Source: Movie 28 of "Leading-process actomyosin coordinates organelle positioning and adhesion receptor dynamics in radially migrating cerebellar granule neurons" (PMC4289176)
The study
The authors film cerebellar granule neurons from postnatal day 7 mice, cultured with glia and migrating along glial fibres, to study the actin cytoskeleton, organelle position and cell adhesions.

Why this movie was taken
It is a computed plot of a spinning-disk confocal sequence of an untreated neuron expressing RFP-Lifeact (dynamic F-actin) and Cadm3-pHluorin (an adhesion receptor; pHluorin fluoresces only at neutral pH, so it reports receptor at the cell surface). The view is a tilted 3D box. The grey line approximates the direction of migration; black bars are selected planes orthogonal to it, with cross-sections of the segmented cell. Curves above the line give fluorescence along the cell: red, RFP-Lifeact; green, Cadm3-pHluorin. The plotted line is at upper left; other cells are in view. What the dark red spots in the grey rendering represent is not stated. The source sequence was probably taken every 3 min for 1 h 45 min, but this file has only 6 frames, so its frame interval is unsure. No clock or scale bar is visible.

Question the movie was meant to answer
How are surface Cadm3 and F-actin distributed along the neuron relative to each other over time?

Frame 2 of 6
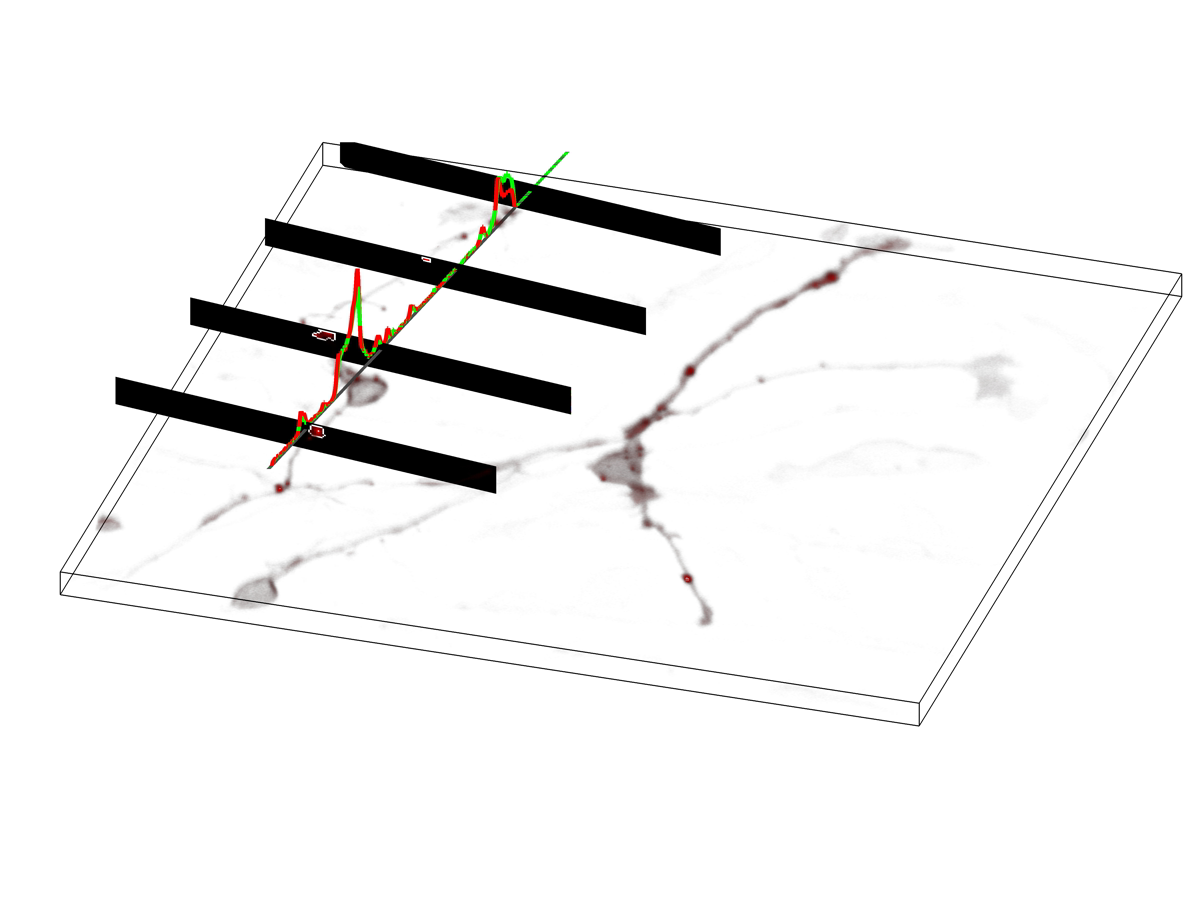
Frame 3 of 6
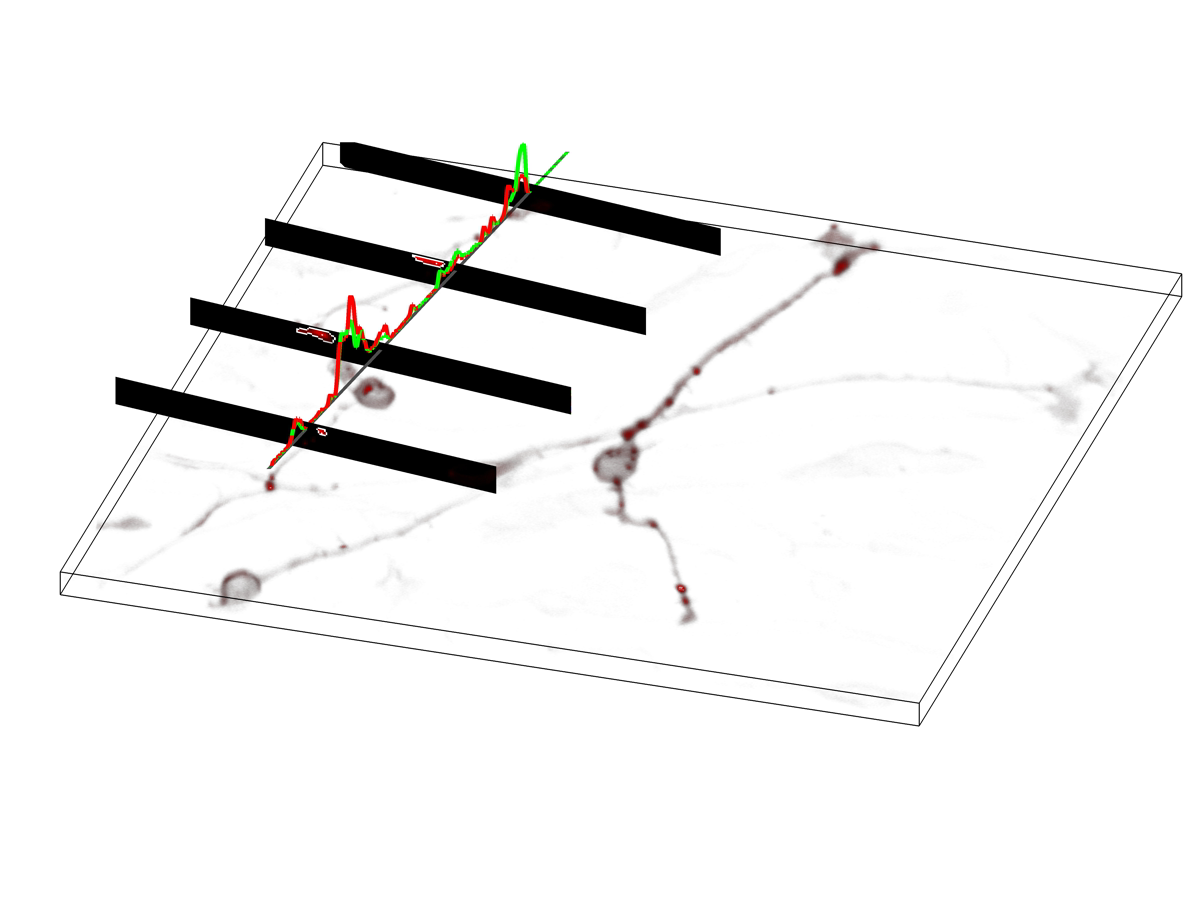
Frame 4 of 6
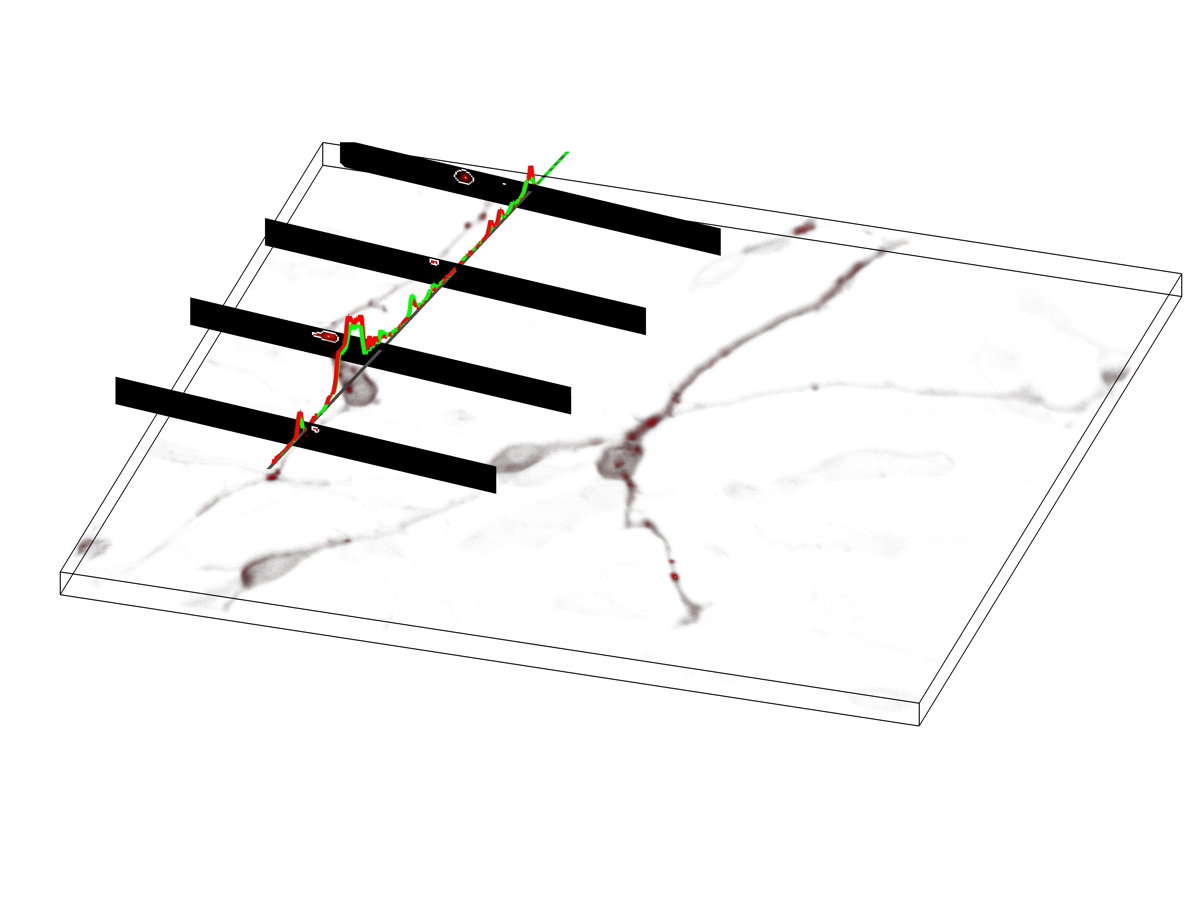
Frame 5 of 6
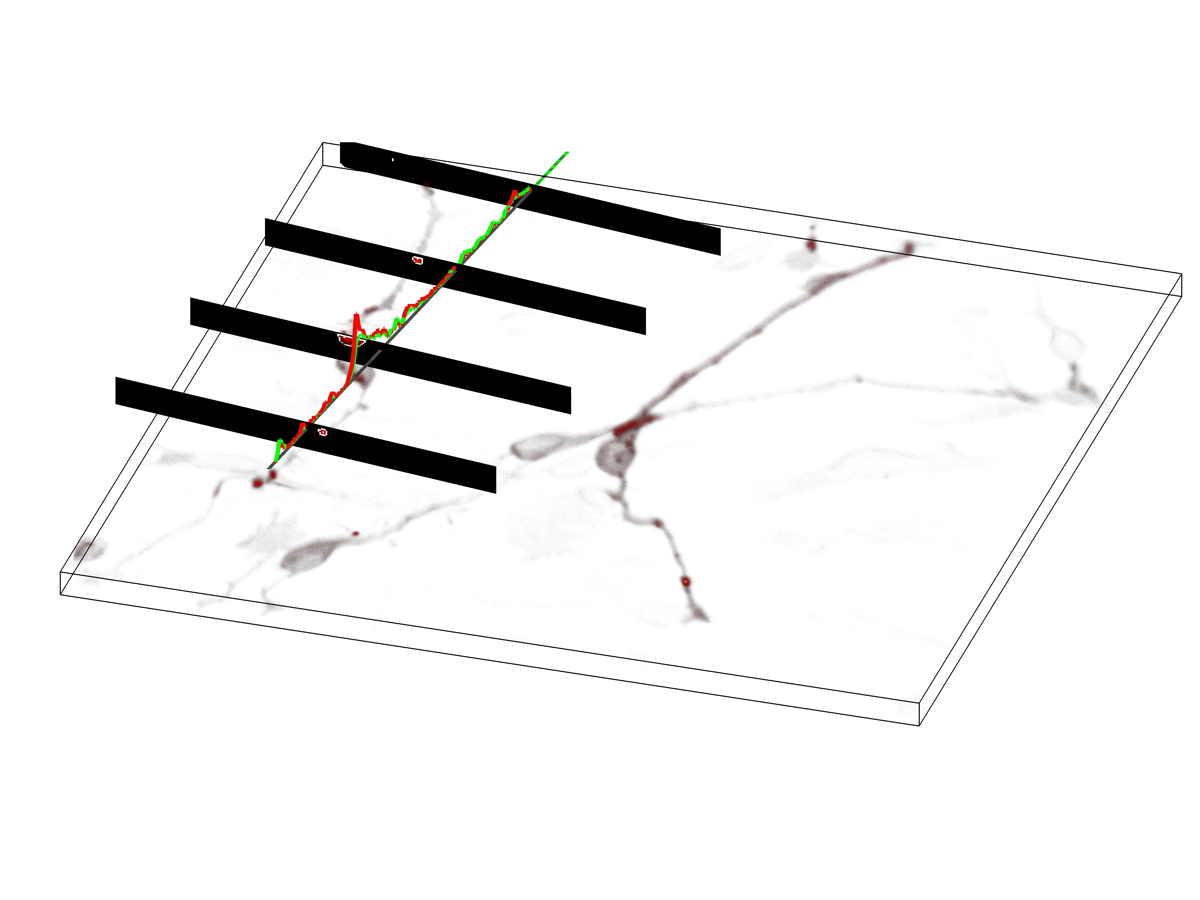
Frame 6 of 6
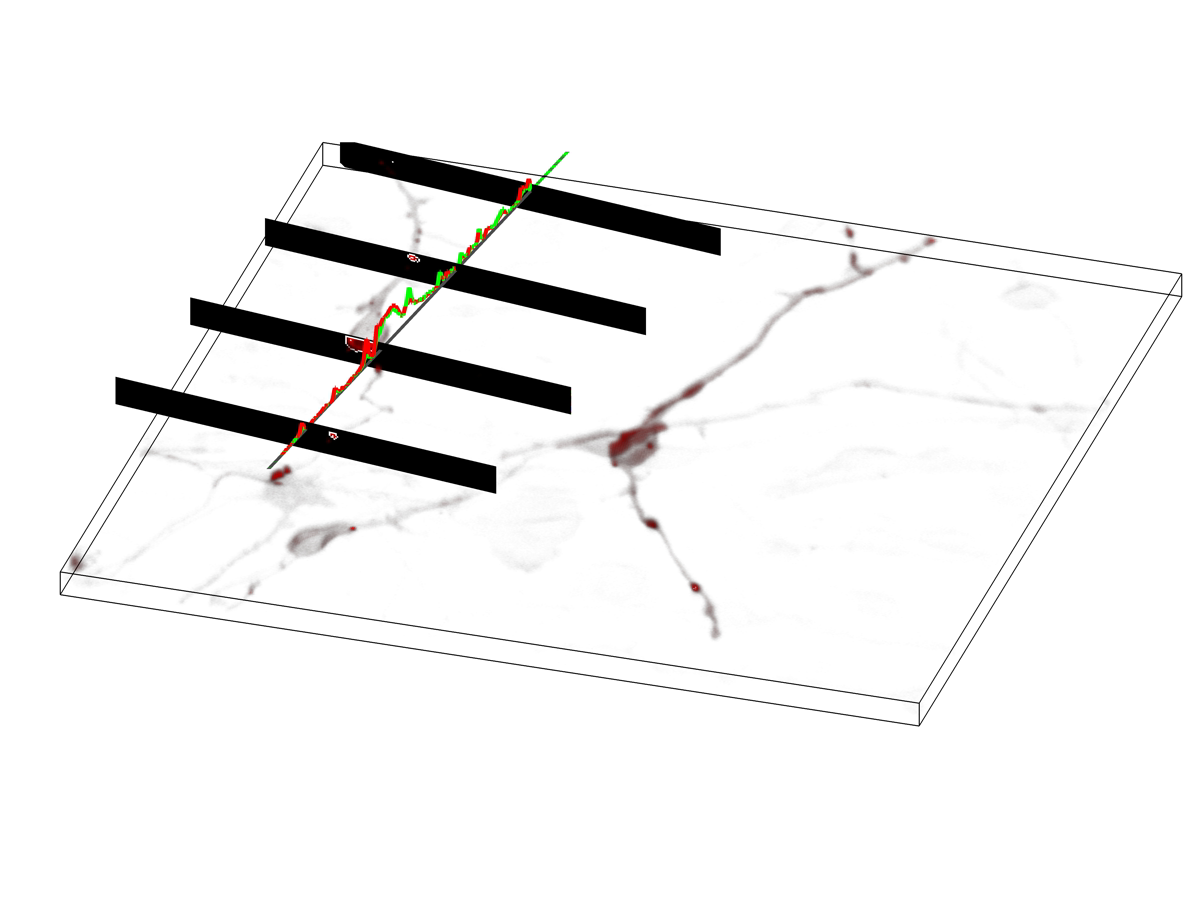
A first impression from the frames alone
A sharp, probably Cadm3-rich peak stays almost fixed while the soma passes it. Seen: the tall narrow peak keeps nearly the same place along the line in frames 2-5. The soma is behind it in frames 2-3 and has moved around or past it by frame 5. In frame 6 a dense spot remains on the thin trailing process. Inference: one contact may serve first as a front anchor and then as a rear anchor, so that the cell slides through it instead of carrying its receptors along. Established: pHluorin reports receptor exposed at neutral pH, so this pool would be at the surface. Alternatives are a succession of different clusters at one favourable site on the fibre, or folded membrane.

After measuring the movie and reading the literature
Neuron body slides past a lasting surface-adhesion patch
In one tracked migrating neuron, a bright patch of surface Cadm3 gathers at the front of the cell body and persists while the cell body moves past it, ending on the trailing process; the authors already describe and plot this.

First, what was not tested. Nothing here shows that the patch bears load, touches glia or keeps the same molecules: there is no force readout, glial label, membrane marker or photoconversion. So the reader's front-then-rear anchor remains an idea.

A granule neuron moving along glia must hold on ahead, pull its soma forward and let go behind. The reader saw a sharp peak stay nearly still while the soma passed it. The six-frame plot cannot settle this alone, because curves are lifted above a tilted line and the soma projects under the peak. I used the 36-frame source sequence of the same cell. Matched without regard to colour, plot and raw profiles agree (mean r 0.84), and the peak falls on the brightest Cadm3 patch in 5 of 5 frames.

The passing is real in this one cell. Puncta merge at the leading-process base, and the patch is present in 28 of 28 frames from raw 9. Its position goes from 3.0 um ahead of the soma centre to 10.9 um behind; a second soma measure gives +3.0 to -11.3 um with one change of sign.

'Almost fixed' is too strong. At full rate the patch retreats 5.9 um and then advances 8.3 um while the soma advances 21.3 um. A weak drift estimate could remove 1-2 um. It lags the soma but is not stationary.

Repeats are mixed. A JAM-C plaque goes from ahead to behind the soma in 14 of 14 frames, also creeping forward. In the other Cadm3 cell, plaques end behind the soma but none could be followed through it. That is 1 of 2 further untreated cells.

The paper's FRAP gives a Cadm3 recovery half-time of 4.26 s in the leading process, so a lasting patch probably does not mean lasting receptors.

Colour is a caution. The peak is drawn mainly red, nominally F-actin, but the raw spot is mainly green. Red-minus-green runs opposite to raw in 6 of 6 frames of the sister plot; here four of six values are near zero, so a swap in this movie is undecided.

The biology is already the authors' result. They write that the cell body translocated past adhesions first located in the leading process and slid past many before these disassembled, and Fig. 8K plots this very band crossing the soma boundaries. The nearest other paper opened, PMC3062553, describes adhesions weakened before the soma arrives, which differs. Only the patch's own slow motion is left as new, in few cells, so the score is low.

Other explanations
1) Succession of clusters at one site: for, puncta merge before raw 11, receptors exchange in seconds, signal halves at raw 16-17; against, a spot in every frame with steps of at most 2.5 um. Faster replacement between 3-min frames is not excluded. About 0.1.
2) Folded membrane or soma thickness: the broad plateau of the plot curve is bulk soma signal; against, the spot is compact and survives on the thin process at raw 29-36. No membrane marker, so a fold or bulb is not excluded. About 0.1.
3) The peak is F-actin because it is drawn mainly red: against, the raw spot is mainly green with some red. Plot red-minus-green versus raw red-minus-green is -0.65 to -0.92 in 6 of 6 frames of the sister Cadm3/UTRCH plot; in this plot it is -0.42, -0.15, -0.01, -0.51, -0.04, -0.02, so 4 of 6 frames are near zero. Colours look exchanged in the sister plot; here it is undecided. No shuffled null was run and one curve can hide the other.
4) Stage drift: cannot reverse the order of two objects in one image, but may account for 1-2 um of the patch's own motion.

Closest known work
PMC4289176 (opened; source): same cell, same patch, same conclusion. Left over from this work: only this patch's own track (back, then slowly forward) and the doubt about plot colours.
PMC3062553 (opened, passages; Shieh 2011): adhesion proteins largely absent from the rear of migrating SVZa neurons, and adhesions may be weakened by endocytosis in the dilation before the soma enters; blocking dynamin shifts them rearward. Differs: other neurons, no plaque surviving behind the soma in untreated cells.
PMC7490296, PMC11790904, PMC5331215: search abstracts only, not opened.

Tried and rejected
Two soma segmentations failed or cut the soma; replaced by an outline and checked by a widest-point measure. Whole-field phase correlation for drift was unusable; masked matching is weak (c 0.29-0.66), landmark tracks dipped to c 0.37-0.51 and are not relied on. Plain correlation could not separate labelled from swapped colours (0.79 vs 0.80); the difference test gave a clear answer only in the sister movie. Automatic peaks in the plot include red section outlines, so only peaks on the curve itself were used. No plaque could be followed through the soma in Additional file 28. My earlier statement that two other cells look similar is narrowed to one.

